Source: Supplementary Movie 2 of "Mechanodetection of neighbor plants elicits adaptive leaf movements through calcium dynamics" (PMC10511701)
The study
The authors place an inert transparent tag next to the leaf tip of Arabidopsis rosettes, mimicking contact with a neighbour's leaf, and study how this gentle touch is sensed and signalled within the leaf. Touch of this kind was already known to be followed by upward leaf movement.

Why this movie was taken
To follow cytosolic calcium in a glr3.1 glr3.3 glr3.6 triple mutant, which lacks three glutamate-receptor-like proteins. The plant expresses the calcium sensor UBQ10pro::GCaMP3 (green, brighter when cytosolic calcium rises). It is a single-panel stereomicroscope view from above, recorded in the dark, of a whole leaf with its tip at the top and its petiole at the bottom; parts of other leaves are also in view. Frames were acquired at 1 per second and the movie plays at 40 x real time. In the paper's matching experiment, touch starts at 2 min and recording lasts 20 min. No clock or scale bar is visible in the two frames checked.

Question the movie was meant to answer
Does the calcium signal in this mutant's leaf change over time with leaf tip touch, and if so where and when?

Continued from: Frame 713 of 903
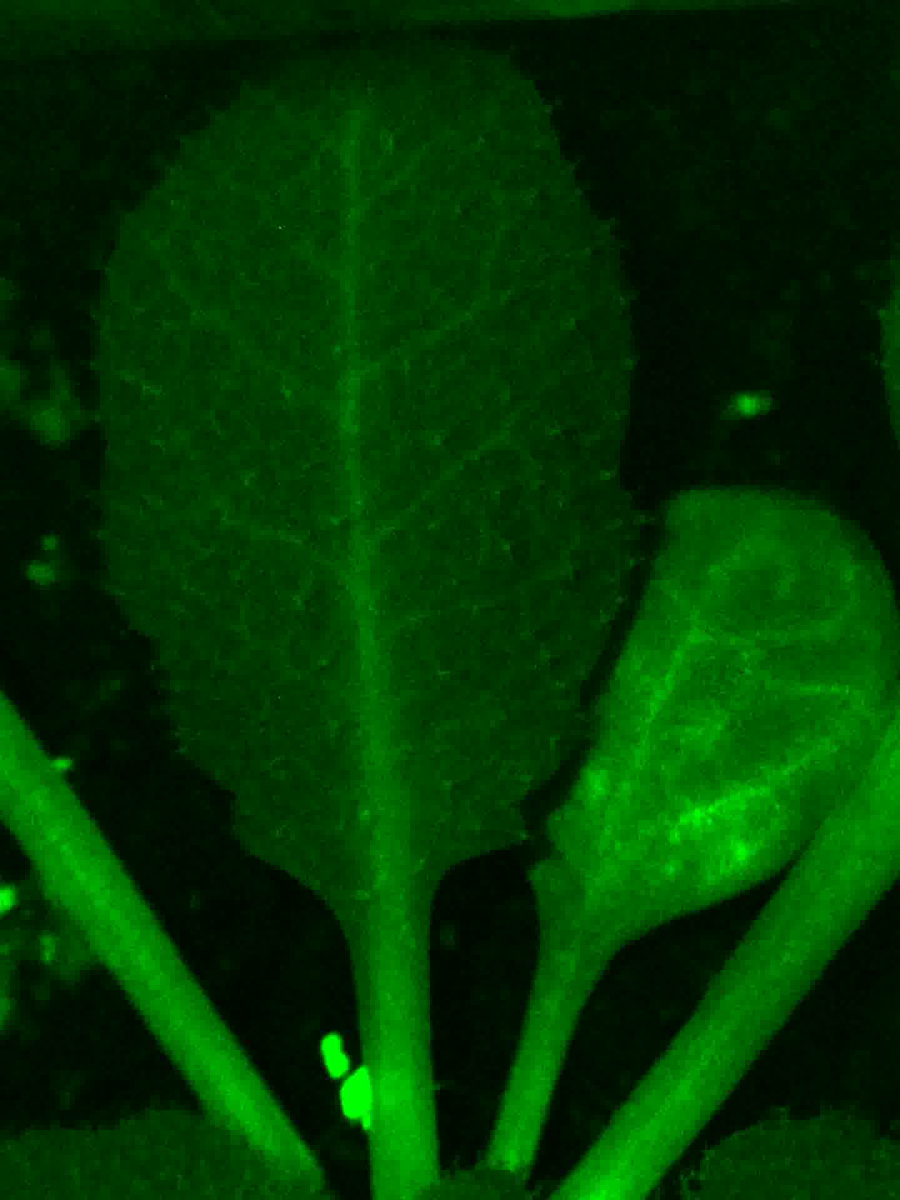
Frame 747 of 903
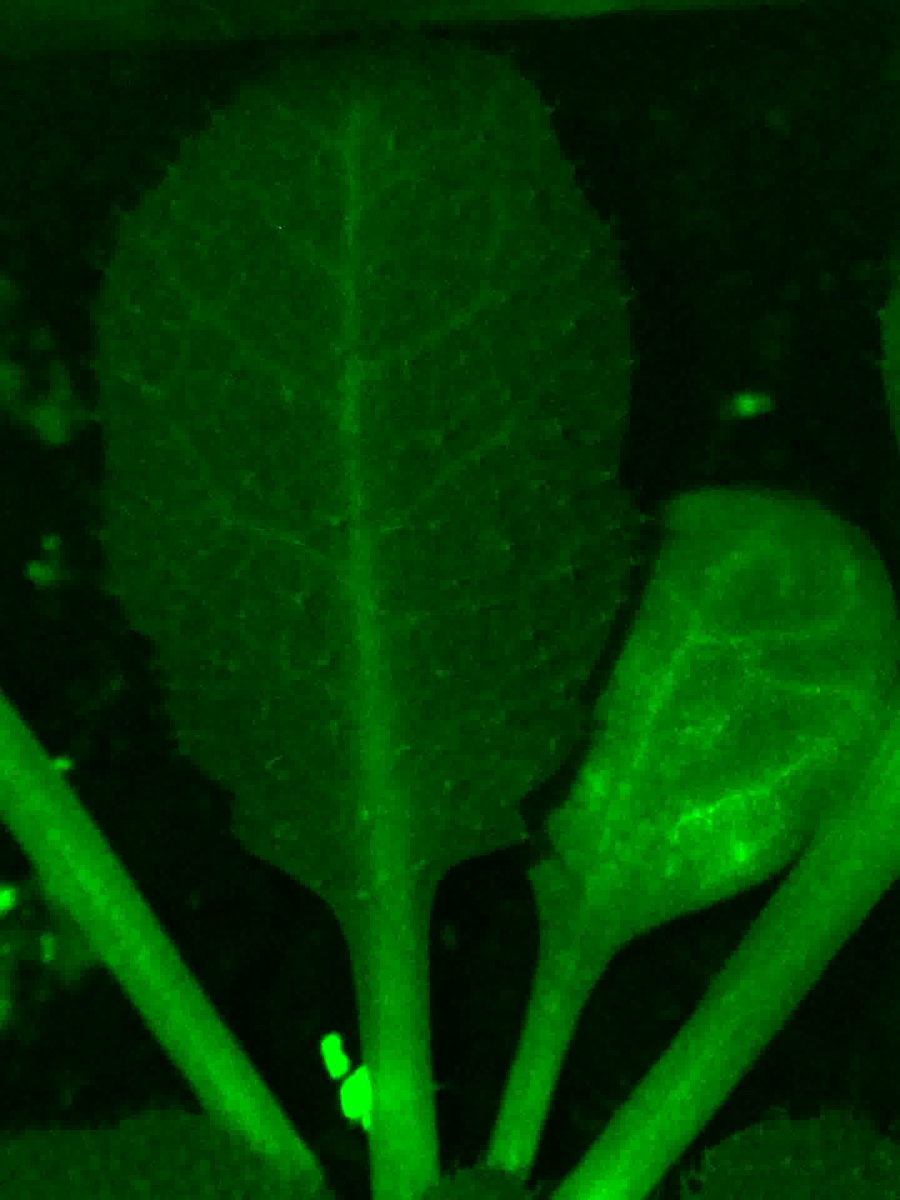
The neighbour's basal blade probably keeps its raised calcium, and more cells join in between the lower vein and lower margin. GCaMP3 signal there becomes a fuller patch by about mid-interval and then holds, while the speckled tissue toward the margin facing the touched leaf also brightens slightly. The patch stays bounded by the vein and does not enter the petiole, so cells are more likely shifting their own balance of calcium entry and removal than relaying a signal along the vein.

The touched leaf launches no new wave, about 14 and a half minutes after contact if the recording spans 20 minutes. Its tip, midrib and petiole hold level, and its side veins vary only within the flicker. The neighbour's activity shows that the sensor can still report local calcium changes in this plant, though not that the touched leaf would reveal a weak one.

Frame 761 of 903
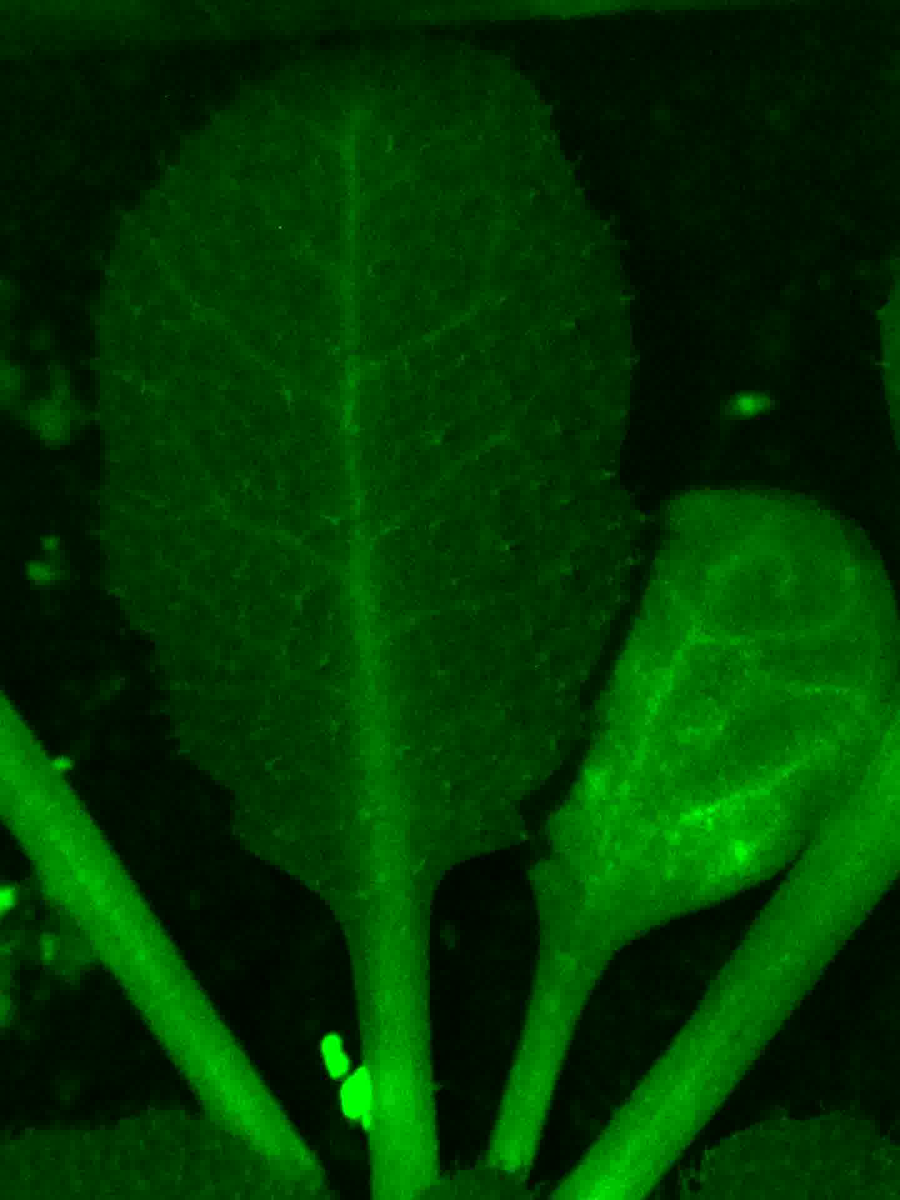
The system did not clearly change over this short interval, about 20 seconds if the recording spans 20 minutes. The neighbour's basal blade holds its raised calcium. GCaMP3 signal stays high in the patch between the lower vein and lower margin and in the speckled cells toward the touched leaf, without entering the petiole. The patch has now lasted more than three minutes, so its cells are probably sustaining calcium entry or release against their pumps, unlike the rapid, transient rise at the base of touched trichomes in other work (PMC8904797). Slight softening of the lower vein and a clearer loop near the leaf tip are within the flicker, so they do not show cells clearing or gaining calcium.

The touched leaf launches no new wave, almost 15 minutes after contact. Its tip, midrib and petiole hold level, and its side veins vary without tip-to-base order, which adds to the evidence against a late tip response in this mutant.

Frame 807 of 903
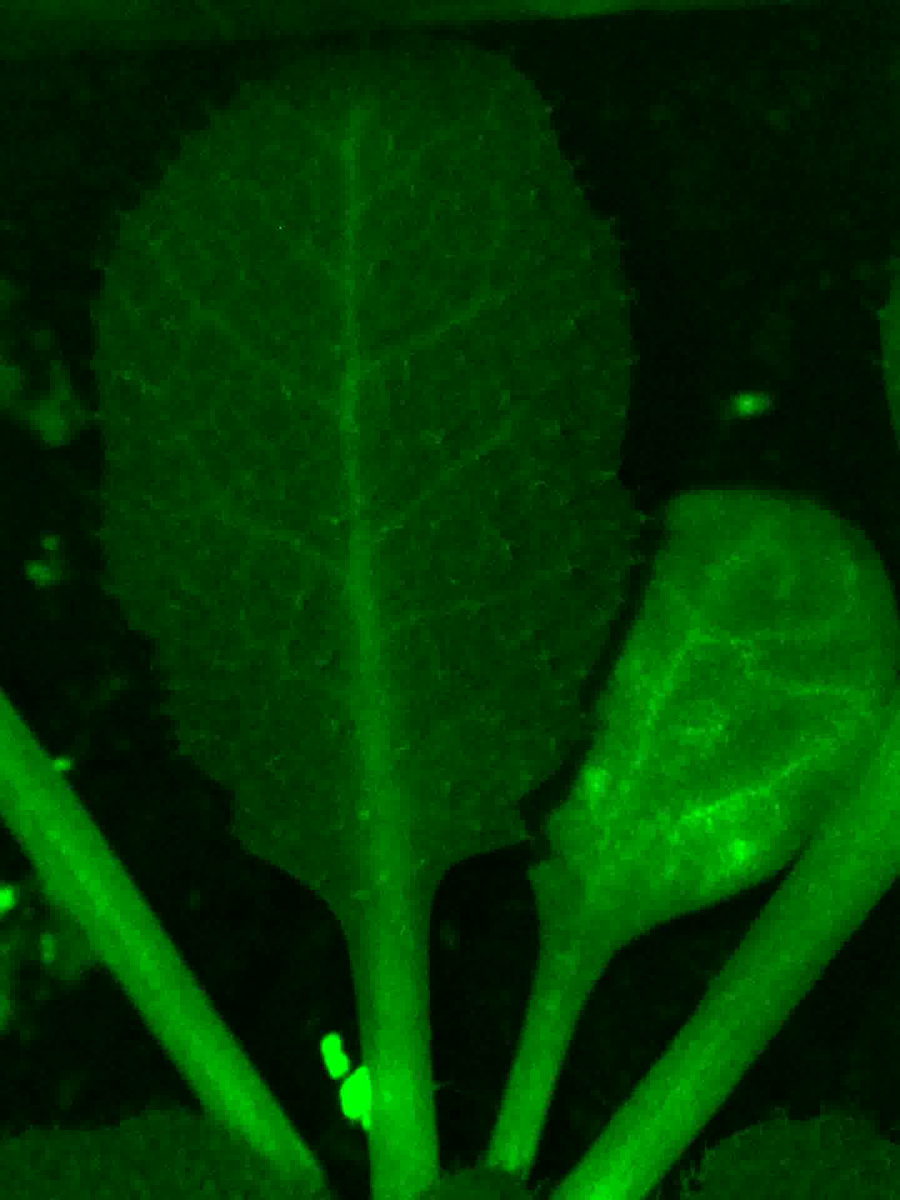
A small group of cells at the neighbour's basal margin, on the side facing the touched leaf, gains more calcium. This compact spot has stood out for about five minutes; its GCaMP3 signal now climbs again by about a tenth, mostly in the second half of the interval, while nearby speckled cells brighten only slightly. The spot neither moves nor spreads, so its cells are probably admitting or releasing calcium locally. Although it faces the touched leaf, no signal appears in the adjoining blade, so nothing suggests a link to tip contact. The patch between the lower vein and lower margin varies without a clear trend and has now lasted over four minutes, which still fits sustained calcium entry or release better than a brief transient.

The touched leaf launches no new wave, almost 16 minutes after contact if the recording spans 20 minutes. Its tip and petiole hold level, and its midrib and fine veins look slightly clearer at the end, but they sharpen and soften together without tip-to-base order, so this is not a relayed vascular signal.

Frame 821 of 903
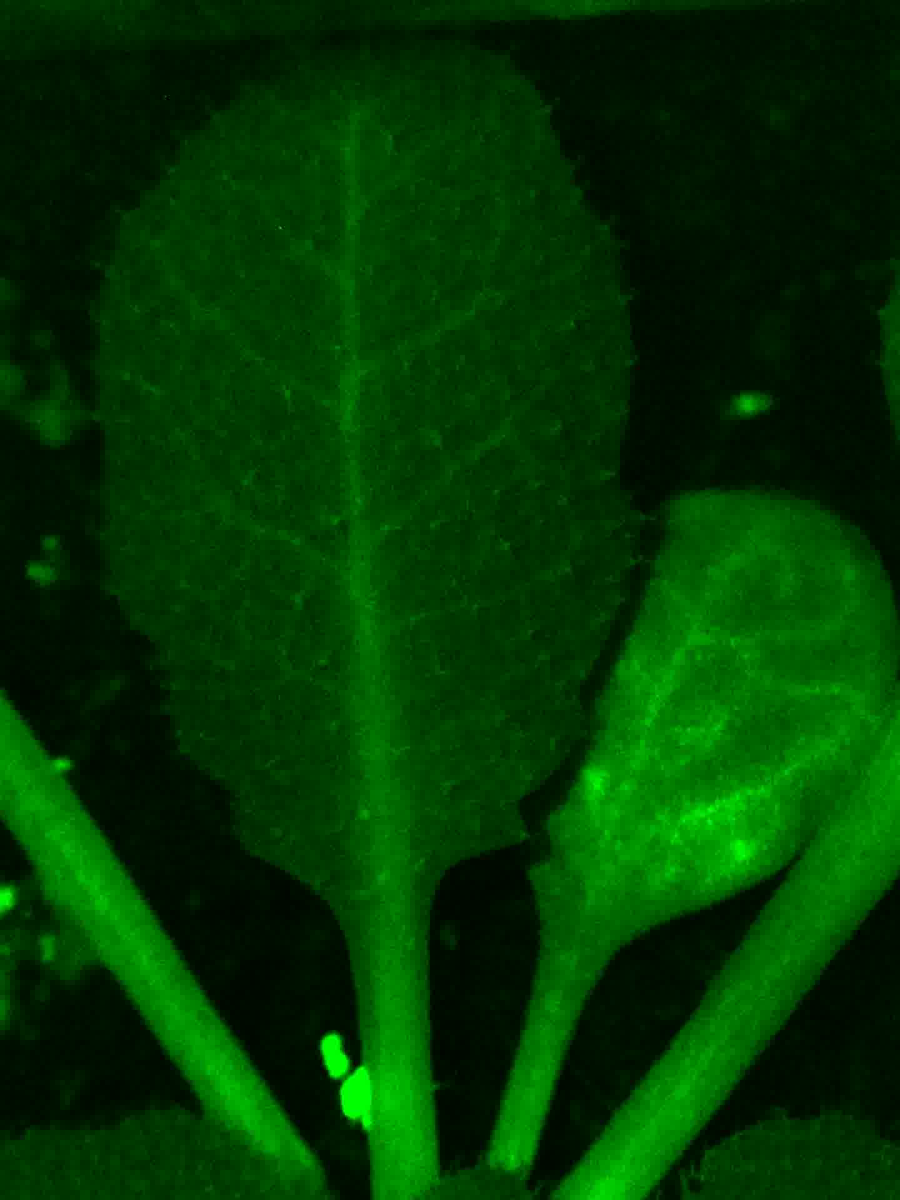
The neighbour's compact marginal spot finishes its latest calcium gain over these roughly 19 seconds, if the recording spans 20 minutes. Its GCaMP3 signal climbs a few per cent further in the same few cells, without spreading. The spot has now stood out for more than five minutes, so these cells are probably sustaining calcium entry or release rather than firing a brief transient. The patch between the lower vein and lower margin holds, and its slightly stronger speckling at the end is within the flicker. Neighbouring cells keep different levels side by side, which suggests that the rise is not being relayed efficiently from cell to cell.

The touched leaf launches no new wave, just over 16 minutes after contact. Its tip, midrib and petiole hold level, and its side veins only vary between frames, so the mutant still shows no late response at the tip.

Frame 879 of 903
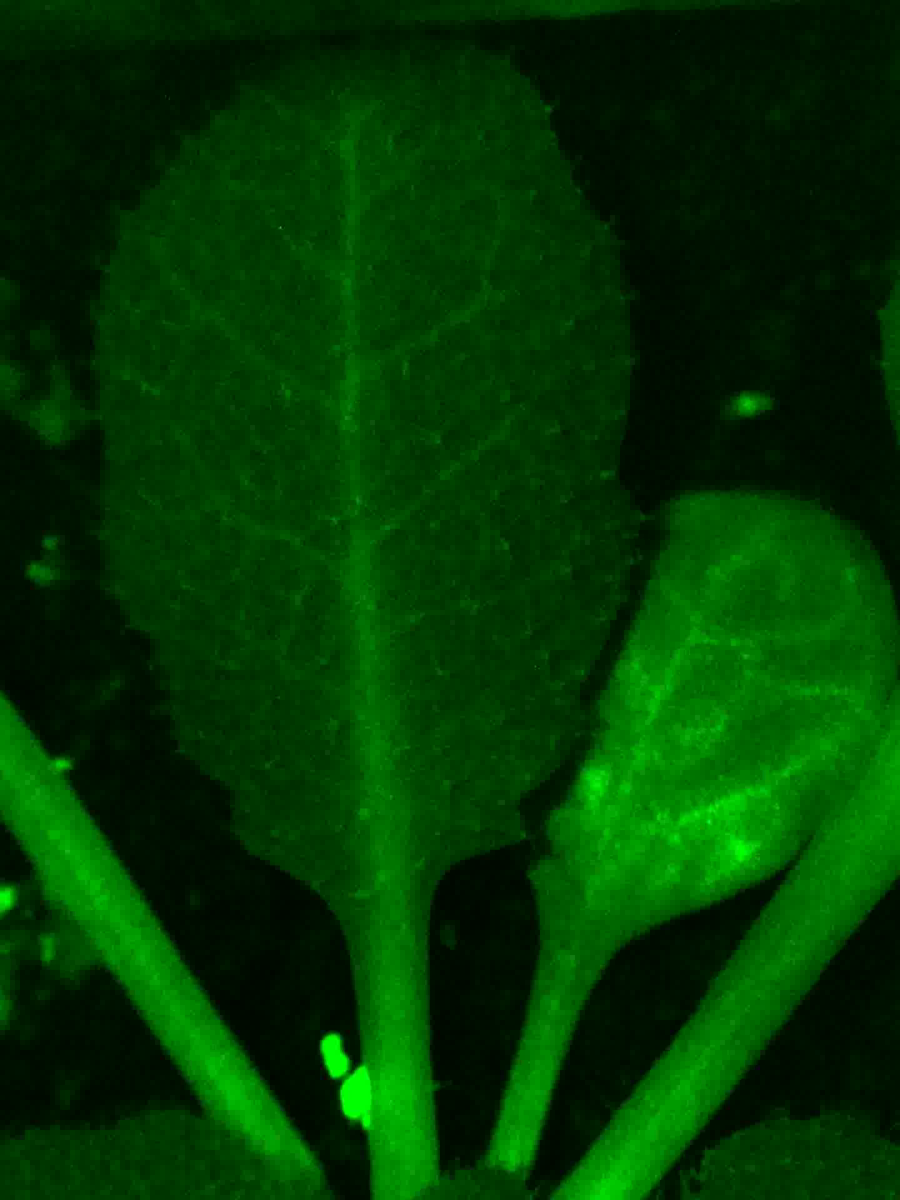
Cells around the neighbour's compact marginal spot probably gain a little calcium. GCaMP3 signal in the speckled basal tissue facing the touched leaf looks slightly stronger from about mid-interval and stays so, while the spot holds its place and changes little. Calcium may be spreading a short way between cells, or nearby cells may be joining independently. The rise is small and shows no clear front, so it only slightly weakens my view that the spot is not relayed. The patch beside the lower vein persists, which fits sustained calcium entry or release there without the three GLRs.

The touched leaf launches no new wave, over 17 minutes after contact if the recording spans 20 minutes. Its tip, midrib and petiole hold level, and its side veins sharpen and soften without tip-to-base order. The period when the paper's wild-type movie shows a bright zone growing beside the tag and spreading into the upper blade has passed without one here, so that response is very probably absent in this leaf.

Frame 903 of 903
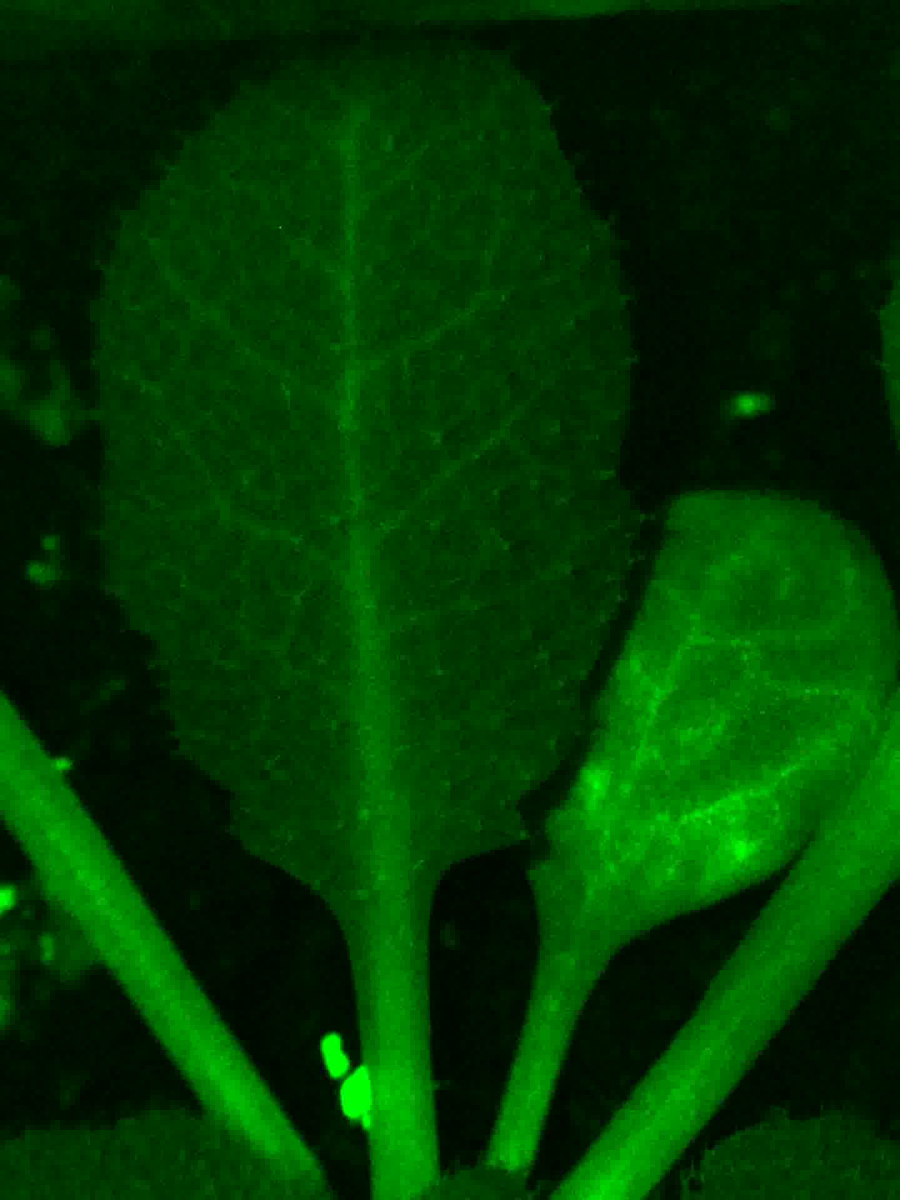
The touched leaf ends the recording without the tip response expected from the wild type, about 18 minutes after contact if the recording spans 20 minutes. Its tip, midrib and petiole hold level, and its side veins vary without tip-to-base order. Across the movie it showed a rise before touch, shared with untouched leaves, and a second rise minutes after contact that passed slowly from tip to base and then stayed up. The second rise had no bright zone beside the tag and ran alongside rises in untouched leaves, so its link to touch is unproven. In the paper's wild-type movie a bright zone forms beside the tag about 8 minutes after contact and spreads into the upper blade. Its absence here fits these GLRs being needed for that signal, but one leaf per genotype is weak proof, and a small rise beneath the tag could be missed.

The neighbour keeps its marginal spot and the patch beside its lower vein. Speckling nearby looks slightly stronger, but within the flicker, so the gain around the spot does not clearly continue. These cells probably still balance calcium entry or release against removal. Their sustained, local activity suggests that the mutant retains some calcium responses, with no visible link to the tip contact.

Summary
Plant cells keep cytosolic calcium low by pumping it into the wall space, vacuole and ER, so channel opening raises GCaMP3 signal. In wounded leaves, GLR3 channels help relay such rises along veins; this mutant lacks three of them. Times assume that the 903 frames span 20 minutes.

The central leaf brightened diffusely at about 1-2 minutes, before contact, together with two untouched leaves. The tag reached its tip soon after 2 minutes and pushed the blade slightly; the early rise then faded in all three. A second rise built up from about 4 to 10 minutes, adding roughly half to the blade's signal above background, more to the midrib and about a third to the petiole. It moved slowly from tip to base and then stayed up. Untouched leaves and petioles rose over the same minutes.

The untouched smooth neighbour faded, pulsed twice around contact, then brightened throughout. Its vein network emerged, and from about 12 minutes stationary groups of cells in its basal blade, including a marginal spot, brightened further.

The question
The calcium signal does change. Before touch it rises across the blade (frames 51-93). After touch it is quiet or falling at first (frames 97-147), then rises slowly (frames 181-521). This rise reaches half its size near the tip at about 6.5-7 minutes and at the blade base at about 8 minutes.

No bright zone forms beside the tag at any time. In the paper's wild-type movie such a zone appears about 8 minutes after contact and spreads into the upper blade over the next 8 minutes. Its absence fits a need for these GLRs. The slow tip-to-base rise could be a GLR-independent touch response or part of a plant-wide change; untouched mutants and more wild-type leaves are needed, and the tag could hide a small tip response.

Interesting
1. The mutant's slow rise passes from tip to base in about 1-1.5 minutes, an order not seen in the diffuse rises of the wild-type and gl1 movies. I am sure of the order, unsure of its cause. Recording untouched mutant leaves, or touching another site, would show whether contact sets its direction.

2. The smooth neighbour, probably a cotyledon, sustains calcium in separate cell groups for minutes. This could reflect age, stress or damage at its uneven basal margin. I am fairly sure of the brightening, less of its cause. Comparing intact and lightly damaged cotyledons with a ratiometric calcium sensor would test this.

3. Several leaves brighten before touch and again later, and veins grow clearer, as they also do in the gl1 movie. Excitation light might trigger calcium entry through phototropins, whose calcium response in seedlings is largest in the third minute of blue light (PMC4915525). This is a low-confidence guess, testable by varying blue-light dose, phototropin mutants and calcium-insensitive GFP plants.

